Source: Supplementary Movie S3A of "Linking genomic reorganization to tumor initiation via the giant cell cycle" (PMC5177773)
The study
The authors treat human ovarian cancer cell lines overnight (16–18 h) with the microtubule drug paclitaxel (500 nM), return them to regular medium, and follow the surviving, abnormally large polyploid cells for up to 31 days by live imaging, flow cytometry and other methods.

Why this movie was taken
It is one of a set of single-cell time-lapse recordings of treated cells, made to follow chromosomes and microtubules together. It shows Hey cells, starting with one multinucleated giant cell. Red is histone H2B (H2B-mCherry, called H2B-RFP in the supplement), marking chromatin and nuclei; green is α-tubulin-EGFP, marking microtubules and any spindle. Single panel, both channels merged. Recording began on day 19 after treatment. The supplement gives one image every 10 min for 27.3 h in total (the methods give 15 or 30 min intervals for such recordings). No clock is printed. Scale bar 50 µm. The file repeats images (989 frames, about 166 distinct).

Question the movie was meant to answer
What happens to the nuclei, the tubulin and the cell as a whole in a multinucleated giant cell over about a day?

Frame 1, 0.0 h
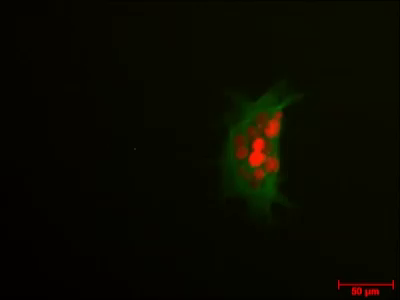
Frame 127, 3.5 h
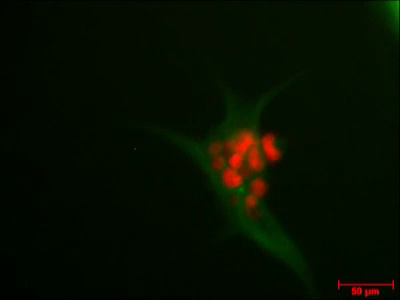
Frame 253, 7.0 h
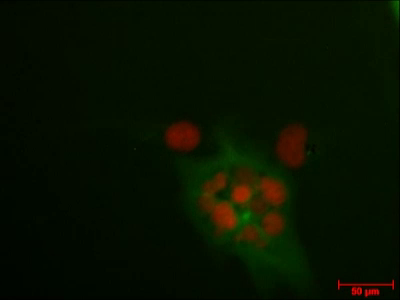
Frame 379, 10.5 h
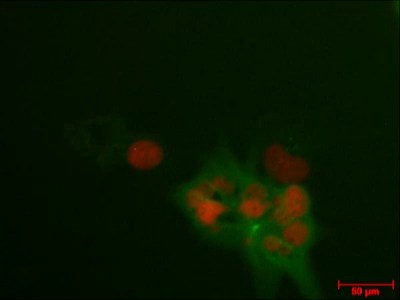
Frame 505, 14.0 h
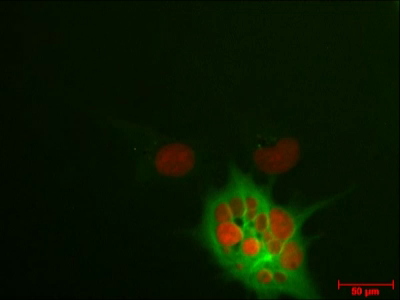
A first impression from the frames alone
A mitosis appears on an interphase giant, with no visible mother cell. Seen: no separate nucleus lies beside the giant from 0 to 1.6 h. A narrow H2B bar then sharpens over its edge nucleus from about 2.3 h and splits at 3.3 h, and two large nuclei leave by 4.3 h. The notes record a jump in total H2B and no fall in the giant's own H2B. The two products become wide nuclei, so their mother's interphase nucleus should have been larger still, yet none is recognisable. Established: a mitotic nucleus sharing cytoplasm with interphase nuclei usually drives them toward condensation, and the giant's nuclei do not condense. Inference, four options: (a) a rounded, weakly labelled cell lay on top and out of focus; (b) a cell had been engulfed by the giant (entosis), divided and escaped; (c) a membrane-bounded daughter compartment had formed in the giant earlier; (d) one nucleus of the giant entered mitosis alone. Options b to d would be unusual and would change how budding from giant cells is read.

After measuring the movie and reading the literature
Budded nuclei are sisters of one mitosis
In the one event filmed, two nuclei said to bud one after another from a giant cancer cell are twins from a single two-way mitosis seen over the giant; the chromatin measurements suggest it was a separate cell's, but where that cell was beforehand is untested.

What is not tested comes first: no z-stack, membrane marker or photoconversion shows where the dividing cell was before it divided, and no image shows it arrive. Everything below rests on one event in one recording, with no repeat in three other movies surveyed.

The first reader's observation holds. In S3A and its red-only copy S3B, a narrow chromatin bar brightens over the giant's edge nucleus at about 2.3 h, parts into two plates at 3.33 h and gives two spreading nuclei by 4.3 h. This is a two-way mitosis, and the products carry equal H2B, 130k and 133k. The edge nucleus survives.

Whose mitosis was it? Chromatin balance points away from the giant. Total H2B rises from about 540-600k before 2.3 h to about 905k by 3.5 h, while the giant goes from about 541k to 567k. The same two cells later divide in clear view, and their H2B falls at most about 14% on condensing. A plate of that content over the edge nucleus should have given more signal and saturation than recorded, and no haze accounts for the rest. Tubulin around the one product measurable early is 7-8 units, against 26-30 around the giant. The giant keeps an interphase microtubule focus and uncondensed nuclei.

Several measurements go the other way. The bar sits on the giant for an hour, and a small tip for three, before most of the light appears. A green dome surrounds the right plate at 3.5 h. An unstable watershed allows a small loss, 10-25k, from the edge nucleus. The giant's own signal drifts upward. The daughters' next divisions, at 18.5 and 20.2 h, fit either of the paper's cycle lengths.

I therefore hold the sister relation at about 97%, and the reader's option (a), a separate cell lying over or settling on the giant, at about 70%. Engulfment or a pre-formed compartment remain possible; inner cells are known to divide and escape, but both should have placed the mother's chromatin in the earlier sum.

The paper plots the event in Figure 2c as two nuclei budding sequentially. It omits the frame of first separation and does not say the 'buds' are sisters. That is the useful correction, and it concerns this movie only: it does not touch the paper's other budding examples, including S5A, or its single-giant cloning. Figure and movie print conflicting scale bars, so 'large' products should not be relied on. A z-stack with a membrane dye, or H2B photoconversion restricted to the giant, would settle it.

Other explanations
Entosis: an engulfed cell divides and escapes (about 10%). FOR: paclitaxel promotes mitotic entosis, inner cells can divide and escape, the bar stays with the giant. AGAINST: the mother should already add about 260k H2B to the sum and does not; no vacuole seen, but none could be without a membrane marker.

Membrane-bounded compartment formed earlier in the giant (about 9%). FOR: described in organoids; tip and bar in place early. AGAINST: same missing H2B; low tubulin.

One giant nucleus divides alone in shared cytoplasm (about 5%). FOR: bar forms on the edge nucleus; its tip vanishes; a 10-25k loss is possible. AGAINST: that loss is a tenth or less of the products' 263k; the nucleus persists; neighbours do not condense.

Sequential amitotic budding, the paper's reading (about 1%). AGAINST: both products come from one two-way split with equal H2B.

Unexplained photometric artefact hiding a mother in or on the giant (about 5%, and a caveat on all). AGAINST: a steady speck/scale-bar reading is constant across the jump, and 2 of 2 control mitoses conserve H2B within about 14%.

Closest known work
Nearest for the event: PMC5177773 (opened), same event, read as sequential budding. Left as new: the two buds are sisters of one two-way split, and the H2B balance.
Nearest for the mechanism: PMC7563411 (opened in passages), a review stating that entotic inner cells can divide in the host and escape; not giants, not this assay.
PMC5505699 (opened in passages): mitotic cells enter adherent neighbours, promoted by paclitaxel; the direction is entry, mostly followed by death.
PMC9957731 (opened in passages): ovarian PGCC organoids with membrane-wrapped cells dividing inside hosts, plus entosis; membrane-labelled and 3D, unlike this movie.
PMC8334289, PMC11394378: search hits only, not opened.
My searches found no re-reading of this movie or H2B balance test of budding; that is limited to titles and abstracts in PubMed Central.

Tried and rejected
Saturation hiding the mother: simulation predicts far more signal and saturation than seen, assuming a plate shaped like the control plates. Condensed chromatin under-reading: controls lose at most about 14%. Defocus: no haze; the giant is soft at S3B 4-10 but its sum falls only about 10%. Exposure change: speck/scale bar constant. Edge nucleus as mother: persists, with little or no loss. Visible arriving cell: none found. Cycle length as a discriminator: dropped, it fits both of the paper's cycles. Watershed sums are unstable in the crowded cluster and are reported only as a caution.

